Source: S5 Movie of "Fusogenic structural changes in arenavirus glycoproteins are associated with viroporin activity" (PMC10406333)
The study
The authors track single fluorescent virus particles in living cells to learn what happens to the viral membrane and the virion interior during entry by endocytosis. Most particles are HIV-1-based pseudoviruses carrying a chosen viral glycoprotein.

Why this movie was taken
It follows a pseudovirus bearing influenza A (WSN) HA, used for comparison with Lassa virus pseudoviruses, on human lung A549 cells. Each particle carries two pH sensors that dim as pH falls: pDisplay-pHuji, anchored on the outer surface of the viral membrane (a red protein, presumably shown red), and Gag-ecliptic pHluorin (EcpH), inside the virion (presumably shown green). Overlap looks yellow. Particles were bound in the cold and entry was started by warming. Per the methods, 4 Z-slices were taken every 6 s and projected (maximum intensity). The printed clock, read as min:s, runs from 00:00 to 29:54. Scale bar 5 µm. Cells are not labelled.

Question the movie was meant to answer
Do the outer and inner pH signals of a single particle change over time and, if so, when?

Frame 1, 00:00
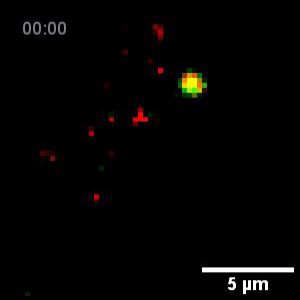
An influenza HA pseudovirus, an HIV-1-based particle roughly a tenth of a micrometre across, sits on or just inside an unlabelled A549 cell and carries a pH sensor on each side of its membrane. From other work, HA binds sialic acid on the cell surface, the cell takes the particle up by endocytosis, and proton pumps acidify the endosome until HA refolds and fuses the viral and endosomal membranes.

The two sensors should separate these steps. Loss of pHuji would report acid around the particle, while loss of EcpH would report protons crossing the viral membrane into its interior. An interior that later regains EcpH brightness could mean that a fusion pore has joined it to the near-neutral cytosol.

For now, one particle shines strongly with both sensors superimposed, so its surroundings and interior are probably both near neutral. It could be at the plasma membrane or in an endosome not yet acidified; without a cell marker the frame cannot decide. Its spot is about 1.5 µm wide because of optical blur and display saturation. The weaker spots nearby show mainly pHuji signal and little or no EcpH, so they may be Gag-poor vesicles, virions with a quenched interior, or cell autofluorescence.

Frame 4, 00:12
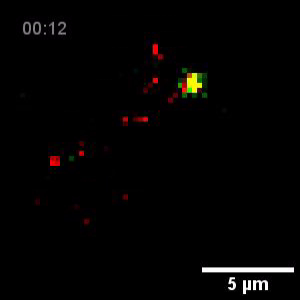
The pseudovirus has not visibly begun to acidify: over these 12 s both pHuji and EcpH stay strong and superimposed, so the medium around the particle and its interior probably both remain near neutral. Small shifts in the balance at the spot's edge are no larger than frame-to-frame flicker, and display saturation could hide a modest dimming at its centre.

The particle also stays put to within roughly 0.3 µm, showing no directed run of the kind motors produce when they carry endosomes along microtubules. That fits a virion held by HA on sialic acid receptors, or one in a pit or early endosome that is not moving; the two sensors cannot tell these apart.

Most of the faint pHuji-channel specks rearrange every 6 s rather than following continuous paths, which weakens my earlier suggestion that they are separate vesicles or virions. Many are probably cell autofluorescence or noise near the detection limit, although a few recurring patches could be real structures.

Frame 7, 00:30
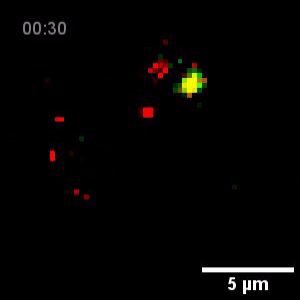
The virion still seems to be waiting in near-neutral surroundings 30 s into the recording. pHuji and EcpH stay bright and superimposed, and the slightly smaller overlap at 00:24 is regained by 00:30, so it is flicker rather than acidification. From other work, pHuji's pKa is near 7.7, so even the mild acid of an early endosome should dim it markedly. Sustained brightness therefore favours a particle still on the surface or only just internalised, although display saturation could mask part of a loss. The particle also stays within a few tenths of a micrometre, with no sign of motor-driven transport.

I was too quick to dismiss the weak pHuji-channel signals. Three patches recur in roughly the same neighbourhoods, a few micrometres or less from the virion or farther off, so they are probably real dim structures. Their shapes change too much to track motion reliably, and their scarce EcpH fits Gag-poor vesicles or autofluorescent organelles equally well.

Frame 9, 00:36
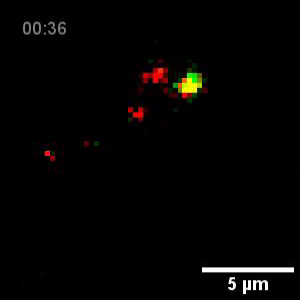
The virion still shows no acidification on either side of its membrane: pHuji and EcpH remain bright and largely superimposed, and the particle has not clearly moved. HA has therefore probably not yet met the low pH that triggers its refolding, which fits a virion on the surface or in a compartment that is still near neutral.

EcpH now dominates one edge of the spot and pHuji the opposite edge, but the offset is about 0.3 µm, larger than the virion itself. It cannot be the membrane separating from the core within one intact particle, and is more likely noise or slight movement between exposures.

The two pHuji-rich structures nearest the virion persist. The farther one spreads and its centre shifts by roughly 0.6 µm, which could be an endosome or vesicle jostling in the cytoplasm, though one 6 s step cannot establish transport. The more distant weak signals mostly fade or vanish, so several of those are probably near-threshold noise.

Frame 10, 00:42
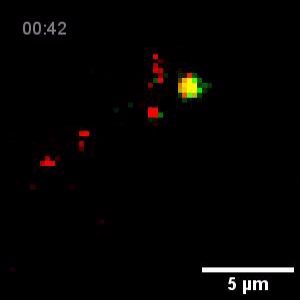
The virion is still in its pre-acidification wait. pHuji and EcpH both remain bright and overlap in a compact spot that moves by no more than about 0.1 µm, so neither the outer face of the membrane nor the interior reports a clear drop in pH. The slight offset between the sensors has changed direction since 00:36, as expected for noise or jitter between exposures rather than a lasting change in the particle.

The fainter pHuji-channel structures change more. The lower of the two nearest the virion becomes compact, and its centre lies about 0.9 µm closer to the virion's side. If it is the same object, a jostled or motor-driven vesicle could cover that in 6 s, but its changing shape prevents reliable tracking. Two distant patches brighten again close to where they had faded, so I dismissed them too readily as noise; they are probably dim, flickering structures, still with almost no EcpH.

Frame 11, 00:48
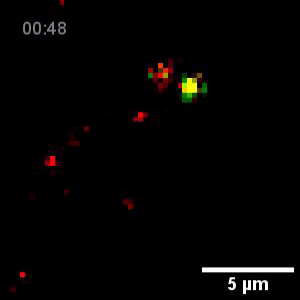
The virion still reports near-neutral pH on both sides of its membrane. pHuji and EcpH remain saturated and superimposed at its centre, which has not measurably moved. The overlap is a little smaller and pHuji has thinned along one edge, but a similar shrinkage at 00:24 reversed within 6 s, so this is not yet evidence of acid reaching the outer surface. A real onset should make pHuji fall over successive frames, probably before or with EcpH.

The lower neighbouring structure now lies about 0.8 µm farther from the virion's side, largely undoing the shift at 00:42. If it is one object, this back-and-forth fits a jostling vesicle, or noisy localisation of a dim one, better than a sustained motor-driven run. The upper structure gathers from a strand into a patch with a few EcpH-positive points. It could hold a little Gag, but such sparse signal may be noise or autofluorescence, and one frame cannot decide.

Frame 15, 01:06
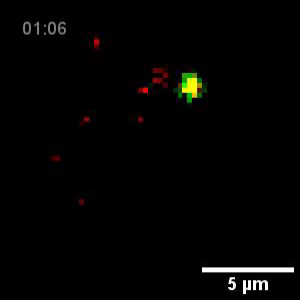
The virion remains in near-neutral surroundings. pHuji and EcpH still saturate together at its centre, and the particle moves by no more than about 0.1 to 0.2 µm over 18 s. The pHuji lost from one edge at 00:48 returns by 01:00 and the rim varies again at 01:06, so that thinning was flicker, not acid reaching the outer face.

A separate pHuji-channel spot without clear EcpH enters the field and travels about 3 µm toward the virion's neighbourhood in successive steps of about 0.9, 1.5 and 0.6 µm. If it is one object, its persistent direction and average of nearly 0.2 µm/s fit a motor-driven vesicle, though a drifting particle is possible.

The upper neighbour's EcpH points do not persist, weakening my suggestion that it holds Gag. It and several other dim structures fade together at 01:06, which suggests a focus or detection change more than simultaneous acidification.

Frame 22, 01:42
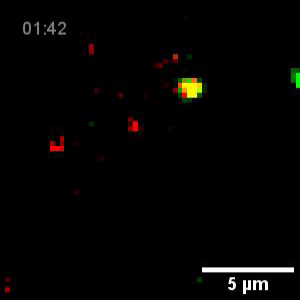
The virion is still in its near-neutral wait, with neither face of its membrane reporting acid. At 01:30 its pHuji and EcpH overlap shrinks and the edges become uneven, but both sensors are strong and superimposed again by 01:42. The particle stays within about 0.2 µm, consistent with surface attachment or a stationary, unacidified compartment.

The dim pHuji structures brighten again from 01:12, supporting a focus or detection change at 01:06 rather than acidification. The lower neighbour drifts only about 0.5 µm over 36 s, so it seems confined. A more distant one shifts about 0.8 µm between 01:18 and 01:30, then stays put. Where the fast spot had stopped, a pHuji spot lingers within about 0.8 µm through 01:42. If it is the same object, it ran and then paused, as a vesicle on motors often does, but its brightness varies too much to prove identity.

EcpH signal without clear pHuji appears briefly and diffusely at 01:18, then as a bright object at the field's edge at 01:42. This could be one or more drifting virions that carry little pHuji or have it quenched, but these sightings cannot be linked.

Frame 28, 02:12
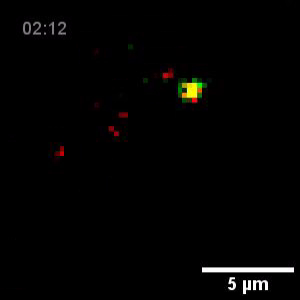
The virion still reports near-neutral pH on both sides of its membrane, now more than two minutes into the recording. pHuji and EcpH remain saturated together at its centre, and it stays within about 0.2 µm. The overlap is somewhat smaller at 02:12 and its rim is ragged, with EcpH prominent on parts of it, but the rim has varied this much before and recovered, so this is not yet acid reaching the outer face. HA has probably not met its fusion trigger.

The EcpH-rich object at the field's edge is gone within 6 s, which fits a loosely attached or free virion drifting past better than one held by receptors.

The lower neighbour stays nearly still until 02:00, drops below detection at 02:06, then dim signal reappears up to about 1 µm away. It may have moved or been replaced, so I called it confined too confidently. The more distant structure wanders only about 0.4 µm, as a tethered or crowded organelle might.

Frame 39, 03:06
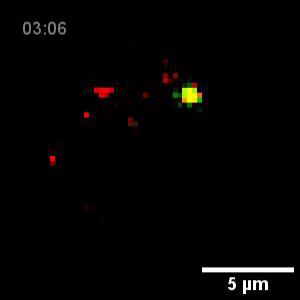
The virion is still waiting for acid at about three minutes. pHuji and EcpH remain saturated together at its centre, and the smaller overlap at 02:30 recovers, so neither face of the viral membrane reports a lasting fall in pH. The particle settles about 0.2 µm from its earlier position by 02:48 and then stays put, as a receptor-bound virion or a confined compartment might; cell or stage drift could do the same.

Elsewhere, a pHuji-rich structure with no clear EcpH brightens about 5 µm from the virion. It may be the dim spot first seen at 02:36, which would have covered roughly 2 µm in 30 s. That fits slow or intermittent vesicle transport, and its brightening could be rising pH, movement into focus or clustering of vesicles.

The upper neighbour vanishes at 02:30 and returns near its old place, so it is probably a persistent dim structure. The lower one, if the same object, shifts up to 1 µm toward the virion and shows faint EcpH at 03:06, too weak to prove Gag.

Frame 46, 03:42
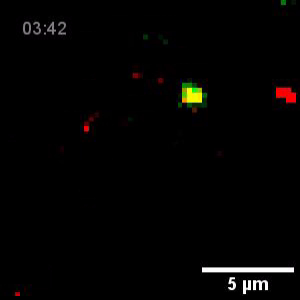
The virion is still waiting for acid. pHuji and EcpH stay saturated together at its centre, so neither side of the viral membrane reports a lasting pH drop. The core shifts by only about 0.2 µm, and the EcpH-rich rim at 03:42 is within earlier flicker.

The pHuji-rich structure about 5 µm away shrinks by 03:12 and is nearly gone by 03:18. That could be acidification, loss of focus or vesicles dispersing, and without EcpH nothing separates these. The lower neighbour stays within about 0.4 µm until 03:30, then fades; its faint EcpH does not persist, which weakens the case for Gag.

At 03:42 a bright pHuji object without EcpH appears about 5 µm from the virion on its other side, absent 6 s earlier. Because pHuji is the more acid-sensitive sensor, its brightness argues against quenched EcpH and probably favours a Gag-poor vesicle drifting in. If the channels are exposed in turn, a fast virion could also be caught in just one, which may explain the EcpH-only object at 01:42.

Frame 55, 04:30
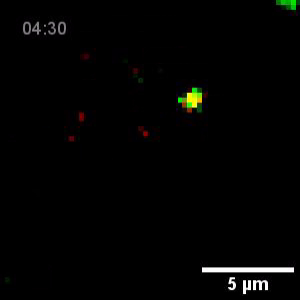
The virion still shows no selective loss of either sensor, so acid has probably not reached its outer face or interior. Its saturated overlap of pHuji and EcpH is somewhat smaller from 04:06 onward, but both sensors stay strong at the core. A shared slight dimming would fit focus change or bleaching as well as early acidification, in which pHuji should fall more clearly. The particle shifts only about 0.2 µm, so it remains held or confined.

The bright pHuji object is gone by 03:48, as expected for something drifting past. By contrast, an EcpH-rich object at the field's edge persists and grows brighter, probably partly by moving into view. Nearly 50 s without clear pHuji is too long for my alternating-exposure explanation, at least here. It could be a virion lacking pHuji, or one in an acidic endosome with its interior still near neutral; its earlier history is out of view.

The dim pHuji specks rearrange too much to track, and none visibly joins the virion.

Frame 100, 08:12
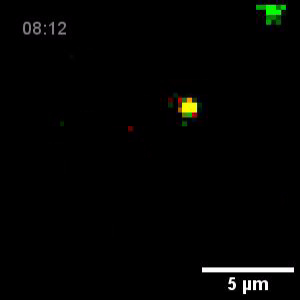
The virion remains in its near-neutral wait past eight minutes: its pHuji and EcpH core stays saturated in every sampled frame, and the smaller overlaps recover, so neither membrane face reports lasting acid. From other work, influenza particles are internalised asynchronously over many minutes, so a wait this long is plausible, but uptake itself is invisible here.

The virion shifts about 0.5 µm in small steps, too slow and short for a motor-driven run. The EcpH-rich object moves roughly 1 µm from the edge into the field, partly in the same direction, so cell or stage drift probably contributes to both. Now wholly in view, that object still shows no clear pHuji after several minutes. This fits a virion lacking pHuji, or one in an acidic endosome with a still-neutral interior; stable EcpH shows no interior acidification.

The dim pHuji structures become sparser after 05:42, perhaps through bleaching or focus change. The lower neighbour's track is uncertain around 07:00, when a spot appears beneath the virion instead.

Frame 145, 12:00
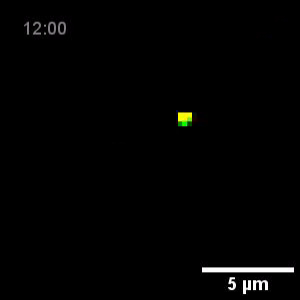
The tracked virion is still waiting for acid at twelve minutes: pHuji and EcpH remain strong and superimposed in its core, so HA has probably not yet met its fusion trigger. Both signals now fill a smaller spot than at the start, having declined in parallel by roughly half until about 10:00. That fits gradual bleaching or a focus change better than acid, since acid outside should dim pHuji selectively. The pHuji-free edge at 12:00 is within earlier flicker.

The virion creeps about 0.6 µm, while the EcpH-rich object first moves similarly, then reverses by about 0.5 µm between 10:42 and 11:18. Shared drift therefore cannot explain all their motion.

That second object is ragged and fluctuates but stays bright until about 11:18. It is weaker at 11:24, gone 6 s later, and has not returned by 12:00. So sudden a loss is not bleaching. If it was a virion, a breach may have let acid into its interior, or a fusion pore may have released its EcpH. It sat less than 1 µm from the field's edge, however, so a quick jump out of view or out of focus is equally possible, and without clear pHuji these cannot be separated.

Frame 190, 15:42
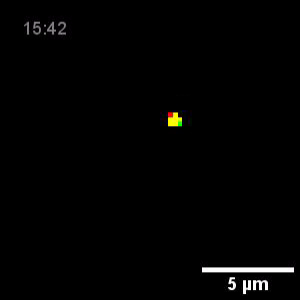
The virion is still waiting for acid at almost sixteen minutes. pHuji and EcpH remain strong and superimposed in its core, and although the overlap shrinks at 12:36 and 13:12, it largely recovers by 13:48. The pHuji missing from one edge at 12:00 is back in later frames, and at 15:42 part of the rim even shows pHuji alone, the opposite of what acid at the outer face should produce. HA has therefore probably not yet been triggered, though saturation could still hide a modest dimming.

The virion creeps about 0.5 µm in a fairly constant direction, averaging only 2 to 3 nm/s. That is far slower than a motor-driven run and fits slow movement of the cell surface or cytoplasm, or stage drift.

The EcpH-rich object does not reappear in the sampled frames, so a brief focus lapse is less likely, but its fate stays open. A small pHuji spot without clear EcpH shows about 2 µm from the virion at 12:36, too fleeting to identify.

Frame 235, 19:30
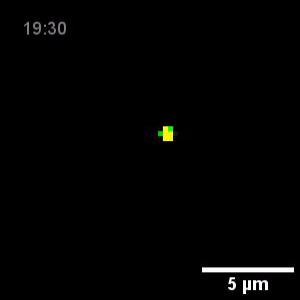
The virion is still waiting for acid at nineteen and a half minutes, but from about 17:36 it begins to creep more steadily. Until then it stays within about 0.2 µm; it then moves roughly 0.8 µm in one main direction by 19:30, or about 7 nm/s. That is two to three times its earlier pace but still far below typical motor-driven endosome runs. Slow flow of the cell surface or cytoplasm, or intermittent transport, could carry it, and with no second bright particle for reference, cell or stage drift cannot be excluded.

pHuji and EcpH remain strong together in the core throughout. The rim dims and favours pHuji in places at 18:12 and 18:48, then EcpH at 19:30, so there is no lasting selective loss of the outer sensor. The overlap is slightly smaller than at 15:42, and a loss shared by both sensors again fits bleaching or focus better than acid. HA has therefore probably not been triggered, and the new movement alone does not show that uptake has occurred.

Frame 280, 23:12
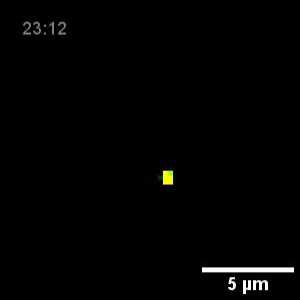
The virion breaks from slow creep into fast, jerky transport, yet still reports no acid on either side of its membrane. It creeps at roughly 5 to 7 nm/s until 21:18, nearly stalls until 22:00, then covers about 0.5 µm by 22:36. Between 22:48 and 22:54 it jumps about 1.3 µm, over 0.2 µm/s, going forward and about 1 µm to one side; by 23:06 it has come back across. The net 1 µm gained between 22:36 and 23:12 hides most of this movement.

No earlier 6 s step exceeded about 0.25 µm. Smooth actin-driven flow of the cell surface or stage drift could explain the creep, but neither readily explains a sudden jump and sideways return. An endosome pulled by opposing motors is the better explanation, so the virion has probably been internalised by about 22:50. In other work influenza-carrying endosomes move both ways along microtubules while drifting toward the nucleus (PMC5079570); without a cell marker the direction here is unknown.

pHuji and EcpH stay strong and superimposed through the jump. If the virion is inside, its compartment is probably still near neutral and HA has probably not been triggered.

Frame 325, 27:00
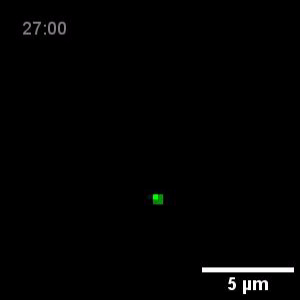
The virion's long near-neutral wait ends as acid probably reaches its outer face. Strong at 23:42, pHuji is a small remnant at 23:48 and gone by 23:54, while EcpH keeps its brightness. So abrupt and selective a loss fits an acidifying endosome, not bleaching or focus. A separate event at 23:18 shows what focus or motion can do: the particle leaps about 1.5 µm, pHuji nearly vanishes and EcpH halves, and both return 6 s later.

EcpH then blinks. It dips briefly at 24:06 and 24:42, and from 25:00 to 25:18 it falls to a trace, partly returns and falls again, but by 25:24 it is back at its earlier level. Similar dips occurred while pHuji was still intact, and this one accompanies steps over 1 µm, so a particle slipping between focal planes is the likelier cause than acid entering and a pore reopening to the cytosol. In a Lassa pseudovirus from the same study, interior acidification removed EcpH for good within about half a minute of pHuji loss. After 25:48 EcpH stays near half its former level. Partial acidification, deeper focus, bleaching or Gag loss could each do this.

The particle covers about 2.7 µm one way by 24:36, then doubles back more than 3 µm by 25:36, as an endosome on opposing motors would.

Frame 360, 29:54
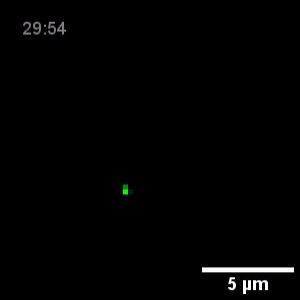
The virion ends the movie in a lasting mismatch between its two sensors. pHuji never returns, so its outer face probably stays in an acidic lumen, while EcpH persists to the last frame, so its interior is probably not fully acidified. In other pseudoviruses ecliptic pHluorin is nearly fully quenched at about pH 6.3 (PMC4749635). A fusion pore could be holding the interior near the cytosol's pH, but an intact, unfused virion that resists proton entry would look the same.

EcpH keeps blinking around its reduced level. It is nearly lost around 28:40, 29:18 and 29:45 and each time returns within seconds, which fits focus excursions of a dim, moving particle better than repeated changes in interior pH. Its overall weakness could still reflect bleaching, partial acidification or some Gag label escaping through a pore.

The particle moves about 1 µm, makes little net progress from 28:00 to 28:54, advances about 1 µm again, then steps back 0.5 µm. Such stop-and-go travel suits an endosome hauled by opposing motors, so remaining EcpH has probably not left that compartment.

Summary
An HA pseudovirus must reach an acidic endosome before HA refolds and fuses membranes; pHuji reports acid outside the particle and EcpH the pH within. Until 23:42 the virion kept both signals superimposed in its core, apart from a 6 s dip in both at 23:18, so both sides of its membrane probably stayed near neutral. Both signals shrank in parallel over the first 10 minutes and then held steady, which fits bleaching or focus change better than acid.

The virion crept slowly until about 22:00 and by 22:54 was jumping more than 1 µm in 6 s, probably as cargo of a motor-driven endosome, although uptake itself is invisible without a cell marker. About a minute later pHuji disappeared within 12 s, between 23:42 and 23:54, while EcpH stayed bright, so the surrounding endosome probably acidified. EcpH then blinked on and off as the particle ran back and forth, stayed near half its earlier level after 25:48, and was still visible at 29:54.

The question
The outer signal clearly changes and the inner one does not clearly follow. pHuji is strong at 23:42, a small remnant at 23:48 and absent from 23:54 to the end, with EcpH undiminished at the switch. This selective loss probably reports acid outside the virion.

EcpH is never lost for good. Its dips, including the deepest at 25:06 to 25:18, last seconds and reverse; a similar dip at 23:18 dimmed both sensors, and both came back. Focus and motion explain these better than acid entering and a pore reopening. In the Lassa pseudovirus of the companion movie, EcpH went dark for good within about half a minute of pHuji. The lasting half-loss after 25:48 is a real change in signal, but partial acidification, bleaching, deeper focus or loss of Gag label could each cause it. Display saturation, the lack of a pH-insensitive reference and a single particle limit the answer, and the movie neither shows nor excludes fusion.

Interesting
Fast transport starts about a minute before pHuji is lost. Entry into a motile endosome may precede acidification, or transport may carry it toward acidic compartments. The order is clear, the cause a guess. Rab5 and Rab7 markers, nocodazole and bafilomycin could separate these.

EcpH survives at least six minutes of probable external acid. This pseudovirus is described as carrying only HA, so without M2, influenza's proton channel, its membrane may simply keep protons out, or early fusion may have clamped its interior to the cytosol's pH. HA does not need interior acid to act: in whole influenza virions, blocking M2 left pore formation at its normal rate (PMC3295812), and in the companion movie of an HA pseudovirus the content marker is lost with no prior quenching of the interior YFP. My confidence in either reading is moderate to low. A releasable, pH-insensitive content marker, with fusion-dead HA or added M2, would test it.

A second, EcpH-rich object without clear pHuji was followed for several minutes, then vanished within 6 s at 11:24 to 11:30, close to the field's edge. It could be a virion whose interior suddenly acidified or lost its contents, or one that jumped out of focus or view. Raising intracellular pH with ammonium chloride at the end would show whether quenched sensors remain.

